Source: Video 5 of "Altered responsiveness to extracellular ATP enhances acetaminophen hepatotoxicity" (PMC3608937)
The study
The authors study liver injury caused by acetaminophen (APAP) overdose in mice, primary mouse hepatocytes and the human hepatocytic line HepG2, and test what extracellular ATP and its P2 receptors do in it.

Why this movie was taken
It is the control recording, HepG2 cells without APAP, to be compared with a separate movie of APAP-treated cells. Cells on glass coverslips in a Hepes-buffered solution were loaded with 4 µM Fluo4-AM, a calcium dye that is brighter when intracellular calcium rises, and filmed by time-lapse confocal microscopy, which monitors both nuclear and cytosolic calcium. ATP (10 µM) was used as the trigger; the moment of addition is not given. One panel, in false colour: the paper describes a rainbow palette for its similar hepatocyte videos, so here blue probably means low fluorescence and green higher. Frame interval and scale are not given, and no clock is printed. The DivX logo is a video-software watermark.

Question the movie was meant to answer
Does intracellular calcium in untreated HepG2 cells change when ATP is given, and if so, in which cells, how strongly and for how long?

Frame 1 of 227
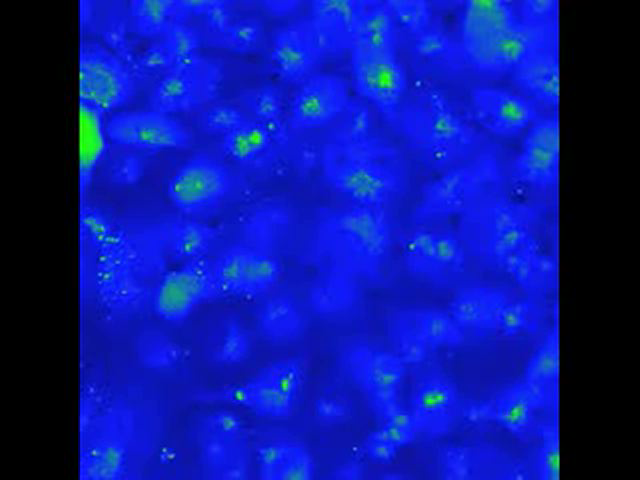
These HepG2 cells, a human hepatocyte-derived line growing as a crowded layer, appear to be at rest, holding cytosolic calcium low while their stores stay loaded. Most cell bodies give only weak Fluo4 signal and no group of cells is lit up together, although a single frame cannot show whether ATP has already been added.

In resting cells generally, pumps move calcium into the endoplasmic reticulum and out across the plasma membrane, keeping free cytosolic calcium near 100 nM. In hepatic cells, extracellular ATP acts as a danger and paracrine signal: P2Y receptors coupled to Gq drive phospholipase C, and IP3 then opens store channels, while P2X receptors admit calcium from outside. A cytosolic rise can spread into the nucleus. The experiment asks how cells not exposed to APAP answer 10 µM ATP, as the baseline for the drug-treated ones.

The cells already differ. Many have a compact brighter patch in the cell body, and some carry fine puncta, probably dye trapped in organelles or vesicles rather than local calcium release. A few are more evenly bright, and one at the field's edge is intensely so; it may be calcium-overloaded, dying, rounded up or simply heavily loaded with dye. Fluo4 is not ratiometric, so only change over time will separate these possibilities.

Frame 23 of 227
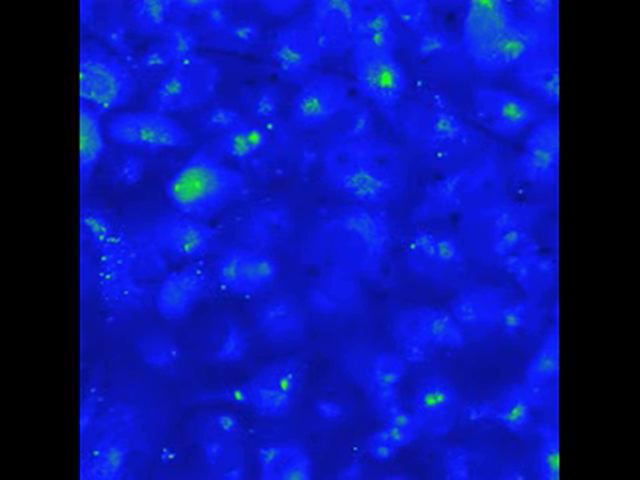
A few HepG2 cells are changing their calcium independently while the layer as a whole stays at rest. The intensely bright cell at the field's edge loses most of its signal, with the steepest drop between frames 8 and 12, and a second evenly bright cell fades more gradually. Over the same period a nearby cell brightens, plateaus around frames 16–19 and remains high, strongest in a rounded region that may be the nucleus, with a fainter rise in the surrounding cytoplasm.

The opposite directions argue against focus drift or bleaching as the cause of these changes, and against a shared response to ATP in the bath, so ATP has probably not yet acted. The rise may be spontaneous IP3-driven release or a response to ATP leaked locally; the falls fit pumps clearing calcium after earlier rises. Dye leaking from a damaged cell could also dim it, though the edge cell keeps its outline. Its fall makes stable heavy dye loading an unlikely sole explanation.

The rest of the layer, compact patches and puncta included, dims slightly and evenly. That fits slow bleaching of Fluo4 with little calcium change behind it, and so still supports trapped dye in the patches.

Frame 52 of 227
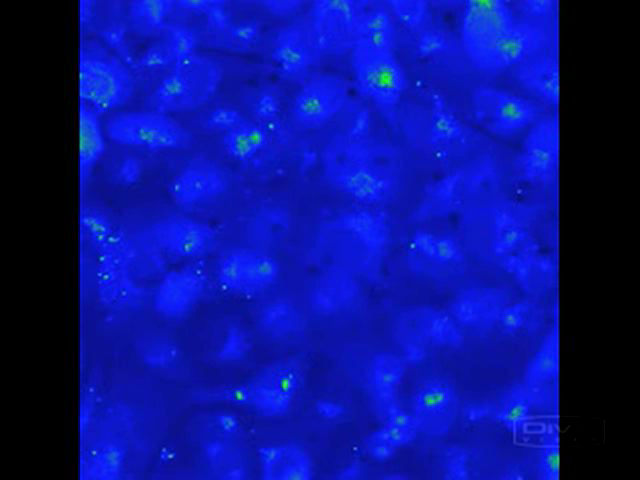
The active HepG2 cell clears its calcium while the cell just below it fires a smaller, shorter transient. The first cell declines from frame 28 and is near resting level by about frame 47. Its neighbour rises from around frame 28, peaks near frame 42 and is back down by frame 52, falling faster than it rose. Both recoveries fit SERCA and plasma-membrane pumps removing calcium once release or entry wanes.

This full return makes the first cell's earlier plateau a long reversible transient, not calcium overload. Its small puncta stay visible after the diffuse signal has gone, again pointing to trapped dye.

The sequence could reflect a messenger passing between the cells, either ATP released locally or IP3 or calcium through gap junctions. Other nearby cells stay quiet, however, so two independent spontaneous events are just as plausible. The layer still shows no shared rise, so a response to bath ATP is not yet evident.

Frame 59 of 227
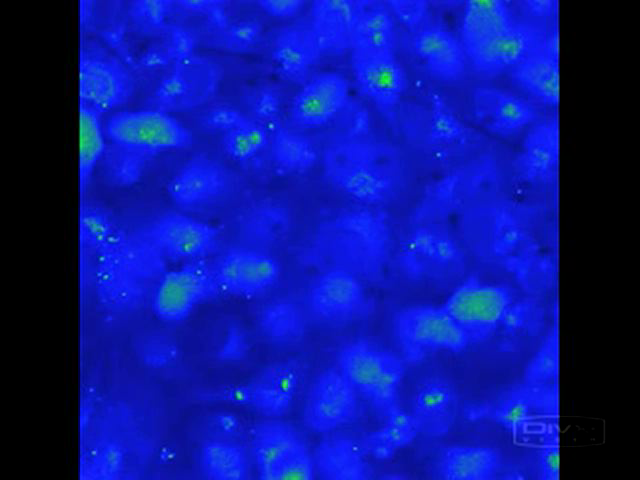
The HepG2 layer now mounts a shared calcium response, very probably to the added ATP. After quiet frames through 55, one cell begins to brighten at frame 57, its neighbour and a few separated cells follow at 58, and by 59 cells across the layer are rising, some strongly. Distant cells join almost together with quiet cells between them, which fits agonist arriving through the bath better than a wave passed cell to cell. Unchanged compact patches argue against a focus shift.

These rises develop within one to three frames, against roughly 14 for the earlier solitary transient, as expected if many IP3 receptors open together once P2Y signalling crosses threshold. P2X entry could contribute; the movie cannot separate them. Fluo4 brightens through much of the cell body, probably including the nucleus.

Several cells still barely respond. Staggered onsets may reflect ATP mixing, receptor number or store loading, so some may simply be late.

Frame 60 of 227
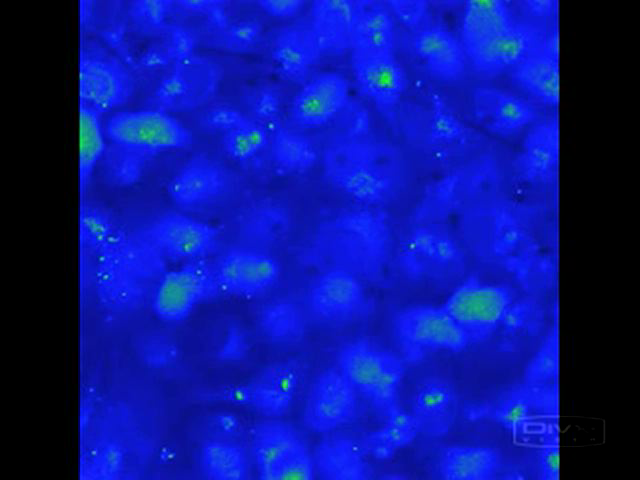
The HepG2 cells show no further calcium change here because this frame repeats the image of frame 59: the signal matches down to the fine texture, and every fifth frame of the recording repeats its predecessor in the same way. It is therefore not a plateau or the peak of the response, and counts of frames overstate elapsed sampling steps by about a quarter.

The response remains as described at frame 59, strong in some cells and weak or absent in others, and whether the quiet cells are late or unresponsive is still open.

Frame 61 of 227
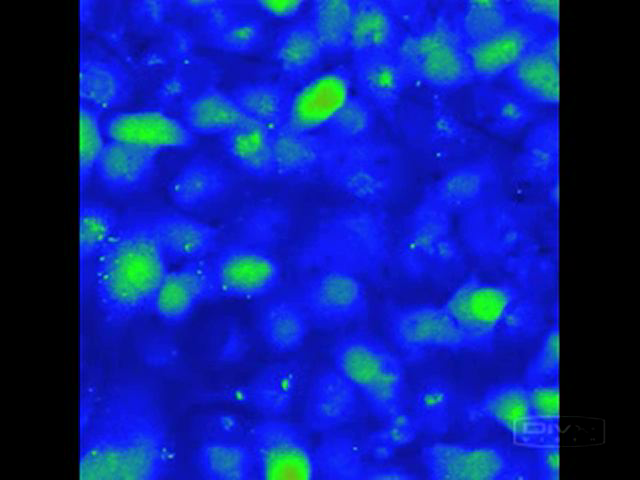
The shared calcium response is still climbing and recruiting more HepG2 cells, so about half of the cells still quiet at frame 59 were late rather than unresponsive. Cells already rising become much brighter, two reaching the highest Fluo4 level so far in the response. Several that were near rest join in, including a large cell on the left that jumps to among the strongest. Frame 60 only repeats 59, so this surge fits a single sampling step.

New responders appear across the layer, as expected for bath ATP. IP3-driven release is probably accelerating because rising calcium further sensitises IP3 receptors; P2X entry could add to it. Fluo4 is often strongest in a rounded central region, consistent with calcium entering the nucleus, though cell thickness or dye behaviour there could exaggerate this. In the large cell the rise fills the region around the probable nucleus before the outer cytoplasm, which is still near rest, so release probably starts there.

The large cell's surrounding puncta barely change as its diffuse signal soars, again suggesting they do not report free calcium. Some cells remain nearly unchanged, perhaps with fewer receptors, emptier stores or less dye.

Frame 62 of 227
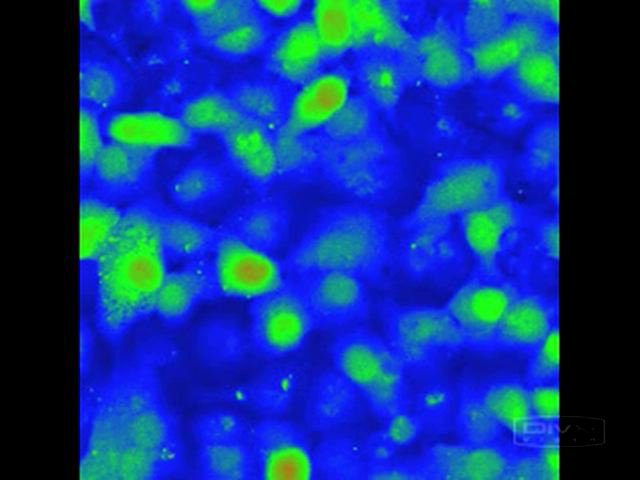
The calcium response widens again as late HepG2 cells join, while the earliest responders start to diverge. Several cells near rest at frame 61, scattered across the layer, brighten within this one interval. Their spread still fits bath ATP acting on cells that cross threshold at different times, probably through differences in P2Y number, IP3 production or store loading. Some strong responders climb further, but a few early ones scarcely rise, including the small neighbour of the large cell on the left. Pumps, or waning release, may already be limiting their rise.

In that large cell, the signal now fills the cytoplasm out to its edges around an even, sharply bounded and brighter round region. This strengthens its reading as a nucleus filled with calcium, although Fluo4 often shines more brightly in nucleoplasm. The mottled cytoplasm probably shows organelles or lipid droplets excluding dye. Some cells with compact patches still barely respond.

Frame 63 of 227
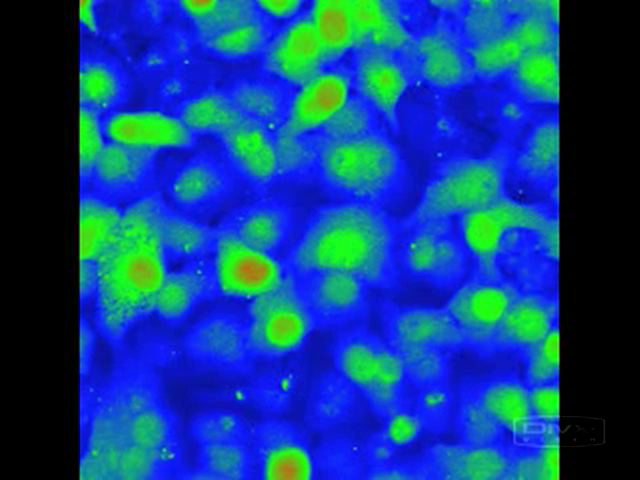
The ATP response reaches a further set of late HepG2 cells while the earliest responders level off, so the layer is now spread across different phases of the same transient. Two large central cells that were only weakly or moderately raised at frame 62 jump within this one interval, and others far apart, including cells near both side edges, join them. Such steep rises after a delay fit IP3 receptors opening regeneratively once each cell crosses its own threshold. Neighbours with different delays again argue against an orderly cell-to-cell wave.

In the larger central cell, the cytoplasm and a brighter, rounded, probably nuclear region rise together, so calcium probably reaches the nucleus within one interval.

One cell with a compact patch, near the top, now brightens throughout its body, so a patch does not mark a non-responder; several others still stay low. Some strong cells keep climbing, whereas the large mottled cell and its upper left-edge neighbour gain little more, suggesting that clearance is catching up with calcium supply there. A second left-edge neighbour, just below the first, is only now starting to rise.

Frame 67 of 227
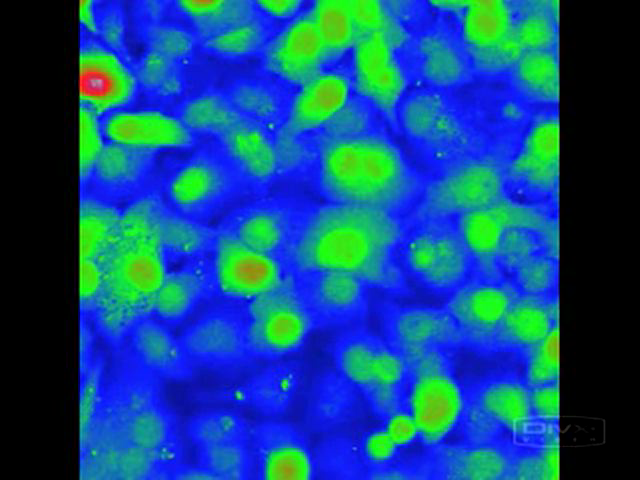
The ATP response reaches the slowest HepG2 cells while early responders pass their peaks, so peak calcium is staggered across the layer. The cell at the upper left edge climbs steeply by frame 64 and is the layer's strongest by 67, perhaps from unusually large release or heavy dye loading. At lower right, a compact-patch cell starts rising at 64 and is bright throughout by 66. A small cell nearby fires between 66 and 67, as does a distant cell near the top right. The local order could involve released ATP, but scattered late starts still favour differing thresholds to bath ATP.

Two rounded regions brighten inside one central cell, probably paired nuclei. In the large mottled cell, nucleus and cytoplasm hold near their peaks and then begin to dim together by 67, so at this stage the probable nucleus follows the cytoplasm closely, as expected if calcium passes readily through nuclear pores.

In one late cell a probably nuclear region becomes visible beside existing puncta. The puncta brighten by about as much as the diffuse signal around them, so the rise probably adds to trapped dye; calcium uptake by those organelles is possible but not needed.

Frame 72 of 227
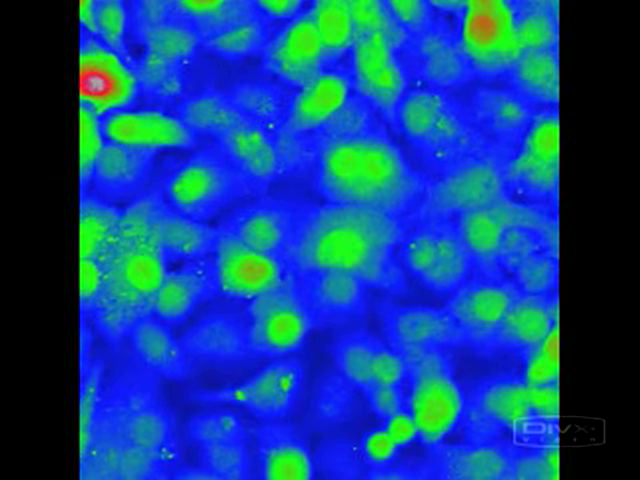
The HepG2 layer has moved into recovery, with pumps now outpacing calcium supply in most responders while a few stragglers still fire. Fluo4 falls gradually in many cells, including the large central pair and the cluster toward the right. After five frames they remain well above rest, so clearance is slower than the one-to-three-frame rises. Continuing store release or calcium entry may be holding it back. Decay rates differ, and simultaneous rises elsewhere argue against bleaching or focus drift as the main cause.

In the large mottled cell the nucleus and the cytoplasm dim together, the cytoplasm at most slightly ahead, so nuclear calcium is probably draining outward to the pumps almost as fast as they clear the cytoplasm.

The strong cell near the top right climbs through about frame 69 and stays high, while the upper-left edge cell climbs to about 71 and shows no recovery. A quiet spindle-shaped cell at lower left brightens from about 71, filling its body and thin process by 72. Its bright puncta were present beforehand, fitting trapped dye in this cell. Such late starts probably reflect high thresholds, though ATP released by neighbours could contribute.

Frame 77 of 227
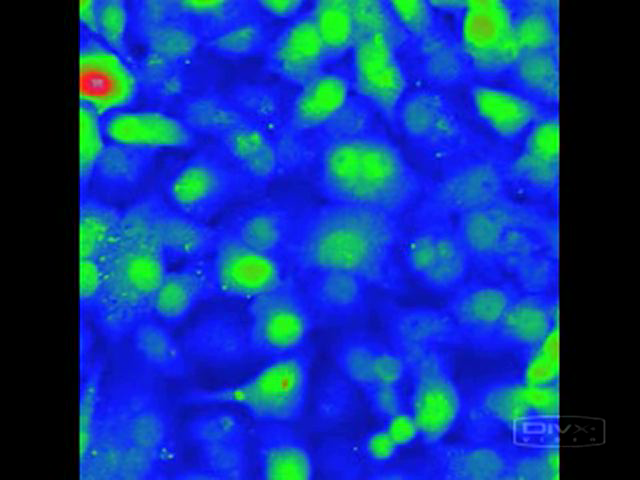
The HepG2 layer continues to recover while a very late cell fires, so the ATP response now spans complete onset and strong recovery at once. A compact-patch cell at the upper right, almost silent until about 71, brightens around its patch by 73, through much of its body by 74, and stays strong to 77. It starts about 15 frames after the shared onset and takes about five frames to rise, less steeply than the early responders, so calcium release may build more slowly in cells that barely reach threshold. Adjacent cells are dimming, so a passed wave looks unlikely, though locally released ATP remains possible.

The spindle-shaped cell climbs at a similar pace; its bright punctum rises with the cell body, probably diffuse signal added to trapped dye.

Clearance differs between the two large central cells: the lower loses more of its nuclear and cytoplasmic signal, while the binucleate-looking one stays high, perhaps from sustained supply or weaker pumping. The strong top-right cell is now declining, and the upper-left edge cell loses part of its intense core, the first sign that it too is recovering.

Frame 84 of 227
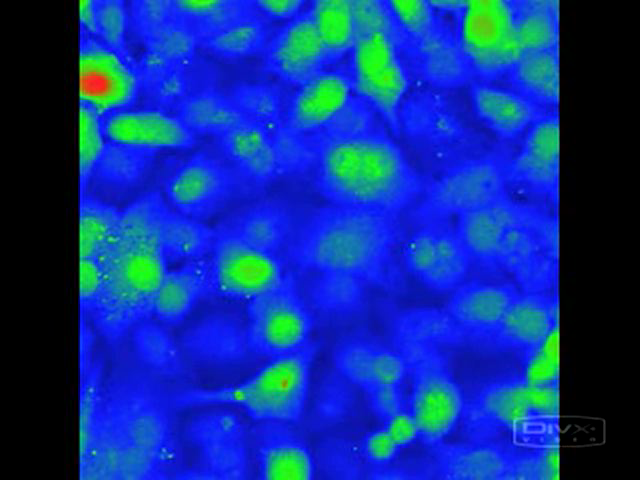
Recovery still prevails in the HepG2 layer, but it is slowing, and a few cells already begin to rise again. The late compact-patch cell at the upper right dims slowly until about frame 82, then falls faster and has lost nearly half of its body signal by 84, with its patch standing out again. Its high phase lasts only about ten frames, whereas some cells that fired earlier are still bright, so duration depends on each cell's own balance of supply and removal rather than on when ATP arrived.

The lower central cell has lost about half of its rise, while the binucleate-looking one stays high. Its nuclei stand out less from the surrounding cytoplasm, as if calcium or dye signal is evening out between them. The upper-left edge cell loses its brightest core, continuing its recovery.

A cell right of centre dips until about 81, then turns upward by 84, and the compact-patch cell at lower right also turns upward between 82 and 84. These are probably second releases from partly refilled stores, with ATP presumably still present to drive IP3 production.

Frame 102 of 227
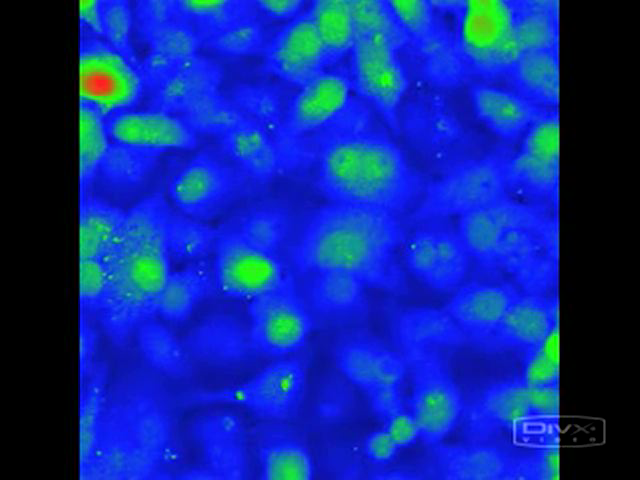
Well over a third of the responding HepG2 cells now fire a second, smaller calcium transient, so recovery stalls across the layer from about frame 84 to 94 before resuming. Most of these second peaks fall between 86 and 98. The compact-patch cell at lower right peaks near 90, below its first peak, and is back near its patch by 102. The late compact-patch cell at the upper right rises again from 88, peaks near 95 and fades, only about 18 frames after its first peak. The lower central cell peaks near 96, the cell right of centre and the left-edge neighbours of the mottled cell near 92, and a right-edge cell near 99.

Partly refilled stores with lingering IP3 could support such repeats, as in agonist-driven calcium oscillations generally; store-operated entry may shape the slower ones. The loose grouping probably reflects cells started together by ATP and refilling at similar rates, though coupling or locally released ATP is possible. Unequal peak times and neighbours that only decline argue against a brightness artefact.

The spindle-shaped cell loses most of its body signal by about 98 while its puncta persist, fitting trapped dye over a cleared transient. The upper-left edge cell falls well below its peak by about 94, then partly rises again, so supply briefly overtakes clearance there too.

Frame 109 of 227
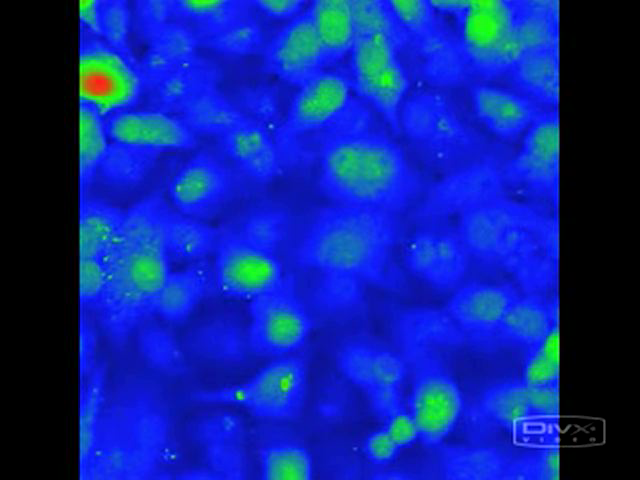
Several HepG2 cells are now oscillating while most of the layer clears calcium again. The compact-patch cell at lower right starts a third rise at about frame 104 and is bright through its body by 107–109. Its earlier rises began near 64 and 84, so the spacing is roughly 20 frames, which suggests a repeating cycle rather than chance firing. The upper-right compact-patch cell also turns upward for a third time, from about 106, and the spindle-shaped cell starts its second transient. With ATP presumably still in the bath, IP3 receptors may open, inactivate at high calcium, then reopen as pumps refill the stores; three rises cannot prove the mechanism.

The two small cells touching the lower-right oscillator rise slightly with it, to about 108, so a messenger passing between them, or similar cycles started together, cannot be excluded.

The lower central cell loses its regained signal, so its second rise was also a transient. The top-right cell and right-edge cell dim too, and a cell between them fades toward rest. A late responder whose signal had returned to rest brightens faintly again around its probable nucleus, a small second response. The binucleate-looking and upper-left edge cells stay high, showing that sustained and oscillating patterns coexist under the same stimulus.

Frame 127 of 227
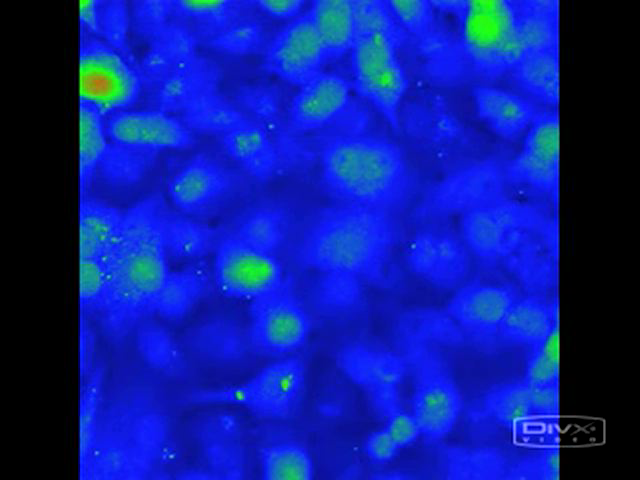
Repeated firing continues in several HepG2 cells, while the rest of the layer keeps clearing calcium. The compact-patch cell at the upper right completes its third transient: its body is bright by 112, peaks around 114, and is back to little more than its patch by 124. Its peaks near 77, 95 and 114 are about 18 frames apart, shorter than the roughly 22 frames of the lower-right oscillator, so each cell probably sets its own interval through store refilling and IP3 receptor recovery.

The spindle-shaped cell peaks near 111 in its second transient, a right-edge cell near 123, and the left-edge neighbours of the mottled cell show small further rises near 113 and 119. These are weaker than each cell's first response and out of step with one another, which argues against a passed wave or a shared brightness change.

The lower-right cell stays bright to about 114, then dims to its patch by 124. The upper-left edge cell's core dims from about 112, consistent with slow clearance, though bleaching could contribute. The binucleate-looking cell fades steadily but remains raised.

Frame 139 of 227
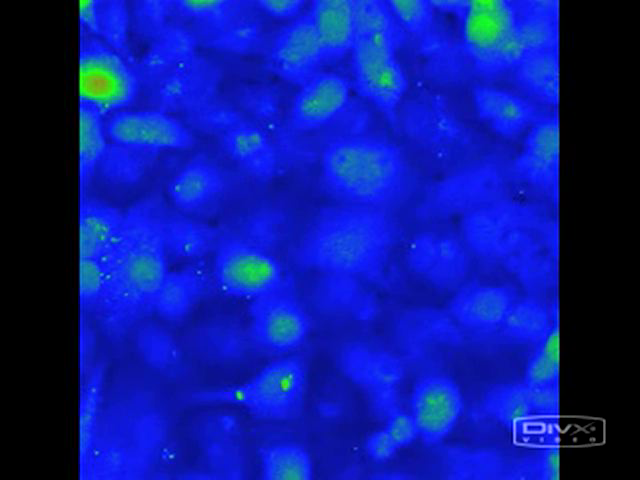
The two most regular repeating HepG2 cells both fire again while most of the rest of the layer clears calcium. The compact-patch cell at the upper right brightens through its body by 129, peaks around 132 and is nearly back to its patch by 139. That is about 18 frames after its previous peak, the same spacing as before, so its cycle is regular and only the height of each transient is falling. The lower-right oscillator rises more gradually from about 129, is bright throughout by 133 and remains so at 139. Its peak comes about 26 frames after its third, so its cycle has lengthened rather than ended.

A fixed interval in one cell and a lengthening one in the other fit cell-intrinsic cycles of IP3-receptor opening and store refilling, run under declining or unequal IP3 drive. Falling heights could come from the same decline, from incompletely refilled stores or partly from bleaching.

The two small cells touching the lower-right oscillator dim as it stays high, suggesting no wave is passed between them this time. Several cells toward the right also fade, probably through continued pumping, with some bleaching possible.

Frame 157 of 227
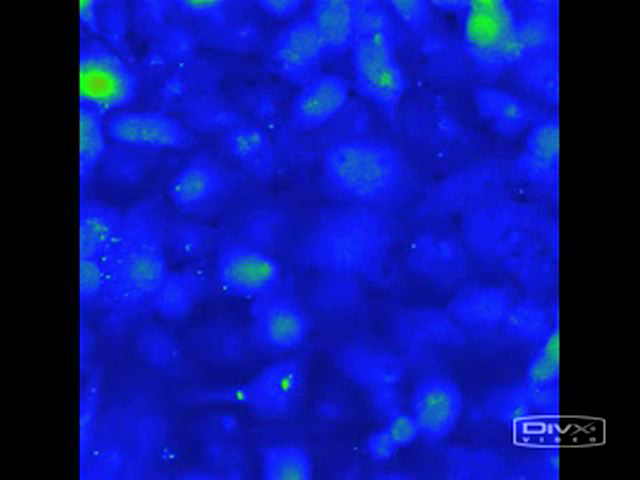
The two repeating HepG2 cells fire again, each on its own schedule, and a few other cells show small rises while most keep declining. The compact-patch cell at the upper right is low at 145, raised through its body at 148–151 and back to its patch by 157. Its peak near 149 comes 17 frames after the previous one, so five transients have now followed at 17–19 frames. The lower-right oscillator falls to its patch by 148 and begins a fifth rise around 154, some 25 frames after its fourth began. Different timing with shared bath ATP fits cell-intrinsic cycles of IP3-receptor opening and store refilling, though unequal receptor input could also contribute.

The strong top-right cell and one small cell beside the lower-right oscillator rise slightly near 148–150, and a right-edge cell near 155. Weak repeats are therefore not confined to the two regular oscillators, though changes this small deserve caution.

The lower central cell approaches its resting level. The upper-left core and left-central bright cell dim slowly; the spindle cell's puncta also dim slightly, so bleaching may add to calcium clearance.

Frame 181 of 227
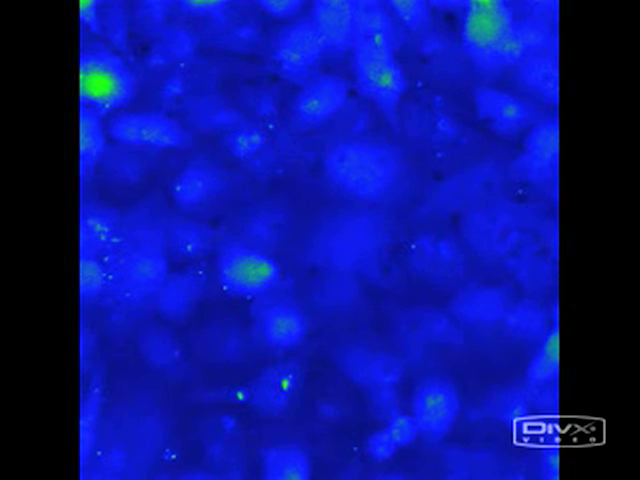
Slow recovery continues across the HepG2 layer, with the two repeating cells as the clearest exceptions. The compact-patch cell at the upper right brightens through its body around frame 166 and is fading by 169. Six peaks have now come 17–19 frames apart, each lower than the last, which supports a regular cycle of IP3-receptor opening and store refilling under falling drive. The lower-right oscillator finishes its fifth transient, highest near 159 and then sinking toward its patch. A very weak rise near 177 comes about when a sixth was due, so its cycle may be damping out rather than stopping abruptly; the change is too small to be sure.

Elsewhere the binucleate-looking cell and the nucleus of the large mottled cell lose most of their remaining signal, while the left-central bright cell hardly changes. This unevenness suggests that calcium clearance still differs between cells, with sustained supply or retained dye possible in that cell. The widespread slow dimming, including the upper-left core, probably also contains some bleaching, as the slow fall before the response already suggested.

